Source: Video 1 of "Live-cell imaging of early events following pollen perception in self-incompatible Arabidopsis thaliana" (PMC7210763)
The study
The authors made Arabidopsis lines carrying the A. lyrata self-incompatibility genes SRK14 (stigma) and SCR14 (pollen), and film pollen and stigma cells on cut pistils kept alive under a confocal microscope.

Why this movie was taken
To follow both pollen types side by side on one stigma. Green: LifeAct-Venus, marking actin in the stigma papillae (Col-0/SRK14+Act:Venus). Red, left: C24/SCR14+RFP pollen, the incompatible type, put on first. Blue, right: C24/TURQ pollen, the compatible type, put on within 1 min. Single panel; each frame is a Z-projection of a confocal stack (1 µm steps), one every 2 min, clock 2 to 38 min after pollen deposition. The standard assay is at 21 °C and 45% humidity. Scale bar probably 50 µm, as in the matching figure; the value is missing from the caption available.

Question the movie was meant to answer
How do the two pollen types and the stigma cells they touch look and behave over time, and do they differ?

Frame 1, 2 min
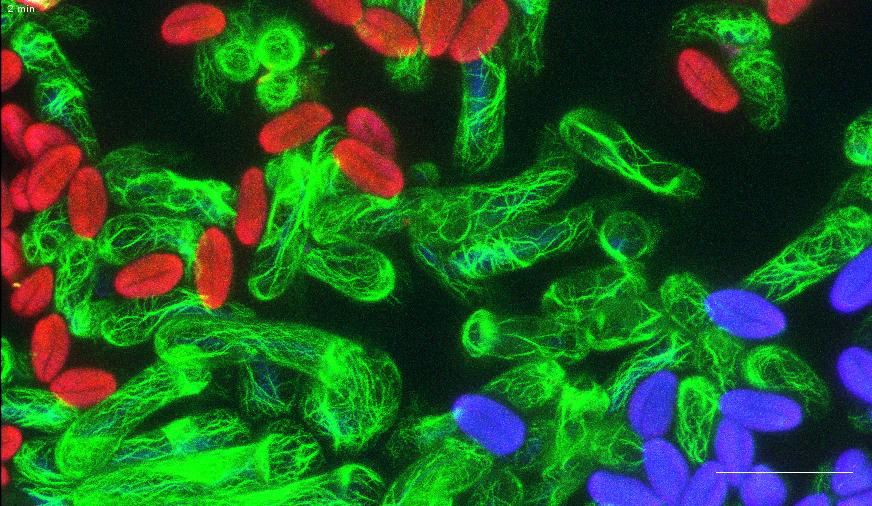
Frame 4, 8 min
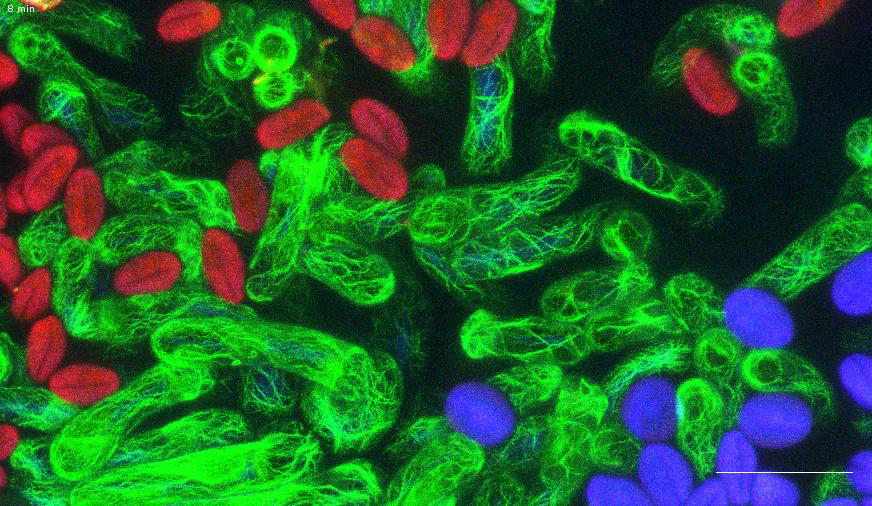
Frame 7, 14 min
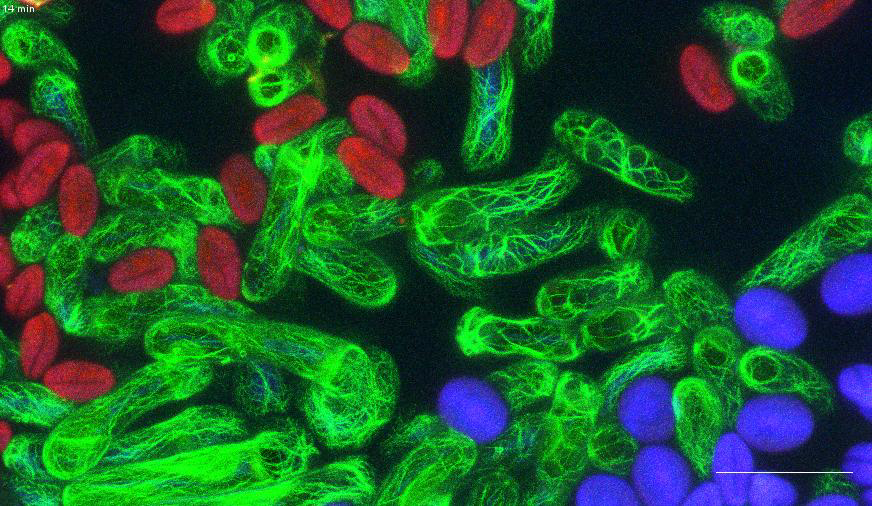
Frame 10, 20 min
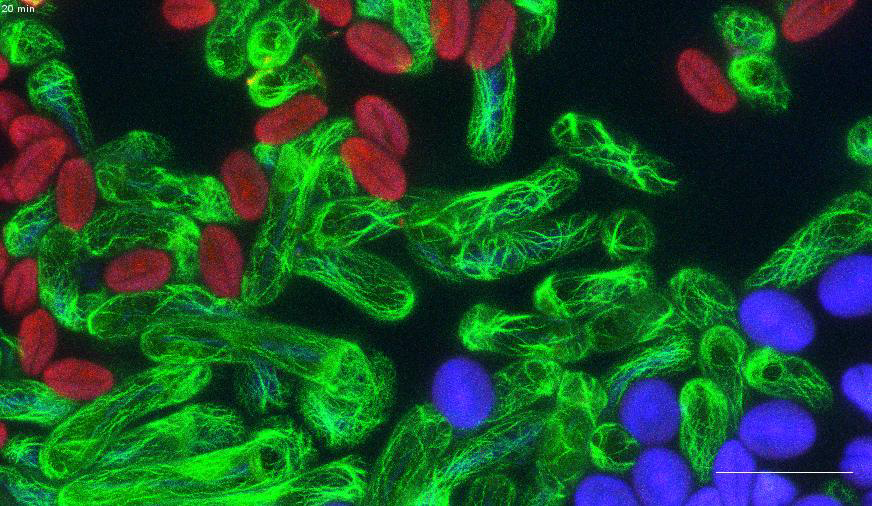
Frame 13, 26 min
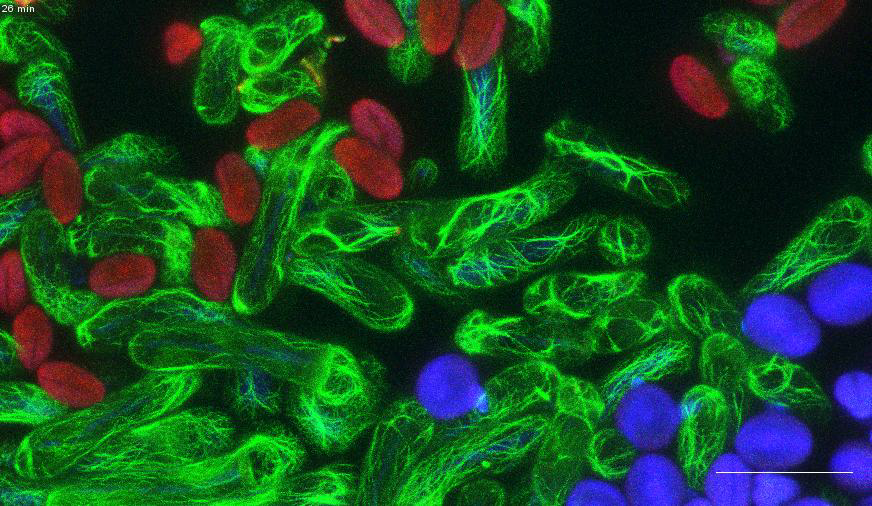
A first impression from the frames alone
Early bright contact patch lies where the tube later enters. Seen: a combined TURQ and LifeAct-Venus patch is clear on this flank at 6-14 min, is weaker by 18-20 min, and returns at 22-24 min at about the same distance below the papilla tip. The tube strand starts there by 26-28 min. Inference: the entry site may be set during hydration, about 16 min before germination, by an aperture already pressed on the papilla or by a local change in papilla wall or membrane. The notes rule out actin tracking water uptake here, but not this patch marking the exit site. It is one case, and simple overlap of a swollen grain with the flank could produce the early patch.

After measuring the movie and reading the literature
Early bright pollen-stigma spot probably marks contact
One hydrating pollen grain shows a bright blue-green spot where it touches a stigma cell and its tube later leaves within about 10 degrees of it, but across 15 grains in two movies only 8 roughly agree, as expected if such spots simply mark contact.

The test that would settle this, following early contacts and tube exits slice by slice with an aperture or pollen-coat marker, cannot be run: the movies are projections without such a marker. What follows is therefore seen for the patch and inferred for its cause.

When a compatible Arabidopsis grain lands on a dry stigma it takes up water through its contact with a papilla, rounds up, and sends out a tube. The first reader proposed that a bright patch on one papilla flank marks the later entry site.

The patch is real, in one grain. Blue has a local maximum of about 210-220 at the papilla edge at 6-8 min, above the adjoining rim at about 155-165; rows 22 px lower show none. Overlap with green is strong at 6-14 min, weakest at 18 min, and rises again as a blue bump appears at 20-22 min. Its rim angle is the same early and late within about 10 degrees, though its distance from the papilla apex shifts by about 2 um. The lead over germination is about 14 min.

Whether it sets the exit is untested, and the counts do not require it. In this movie 2 of 4 grains agree, one only by eye; one is opposite, after drifting and turning, and one is about 90 degrees off. In a second dual pollination, 6 of 11 agree within about 40 degrees, 2 are more than 90 degrees away and 3 shift. Eight of 15 exceeds a random position on the rim, which speaks for some link. But tubes leave within the contact, and the focal contact alone spans about 75 degrees, so contact could give that link. Scoring was not blind and used projected angles. In two close-ups starting at 7 and 10 min, no such patch is seen before the tube leaves at the contact.

The best reading is contact or overlap with an actin-bright flank. Against it, patch blue exceeds the adjoining rim. Coat or scattered light could add to this: detection starts 2 nm above excitation, and blue texture appears on papillae away from TURQ pollen. My RFP-contact control was contaminated. A true polar site in this grain is not excluded.

The source paper reports actin focusing before germination in 10 of 24 papillae, but no early blue patch in what I read; Fig. 5 and Supplementary Figs S2-S3 were not viewed. Early contact-directed polarity is already described with calcium and vesicle reporters, and a germination-site marker in vitro.

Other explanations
(1) Pollen-coat foot, meniscus or scattered light at the contact, with TURQ excited at 448 nm and detected from 450 nm. For: patterned blue on papillae away from TURQ pollen, and blue exceeding the rim. Against: no coat or reflection control. About 15%; untested. (2) A true early polar site (local cytoplasm or pressed aperture) fixing the exit. For: ~10 deg angular match and weak signal persisting through 18 min in 1 grain. Against: 2 of 4 grains in this movie and 2 of 11 in other5 clearly disagree; absent by eye in 2 of 2 close-ups. About 6%; no marker or z data. (3) Local papilla wall or membrane change: not labelled; about 2%. (4) Noise, bleaching or splice: excluded by persistence over frames and the control rows.

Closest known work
Nearest: PMC11712023 (opened in passages). Same: tube outgrowth at the stigma contact site; a brief Ca2+ spike 4.87 +/- 1.70 min in hydrating pollen with uptake from the papilla contact; AtVPS13a polarizes to the future germination site. Different: functional reporters, not cytosolic TURQ overlap. Left as new: only the description of one grain's early two-colour patch. PMC7210763 (source, opened): same assay, actin focus at the contact; no exit mapping in what I read. PMC5225640 (opened in passages): SEC3A-GFP marks the future germination site before shape change, in vitro. PMC12043234: search abstract only, RopGEFs in pollen germination.

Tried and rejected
Apex tracking in a check jumped to a neighbouring papilla in frames 3-9 and 19; redone in a check. Blue-overshoot kymographs were noisy or affected by saturation, so other3 and other4 were judged by eye. Long-axis fits for B and D merged with neighbours and are not used. RFP-contact control failed as a clean control: blue was 23-35 at the median but its 99th percentile reached 94-233 from objects caught in the mask; red-green overlap reached 195-250, as bright as the TURQ patch, but may include coloured debris. Correction: my first draft gave 4-5 of 11 agreeing grains in other5; recounted from a check within ~40 deg it is 6 of 11. Grain C's match is by eye; its automatic score was often brighter at another contact. The blob on top of grain B from 26 min is unresolved.

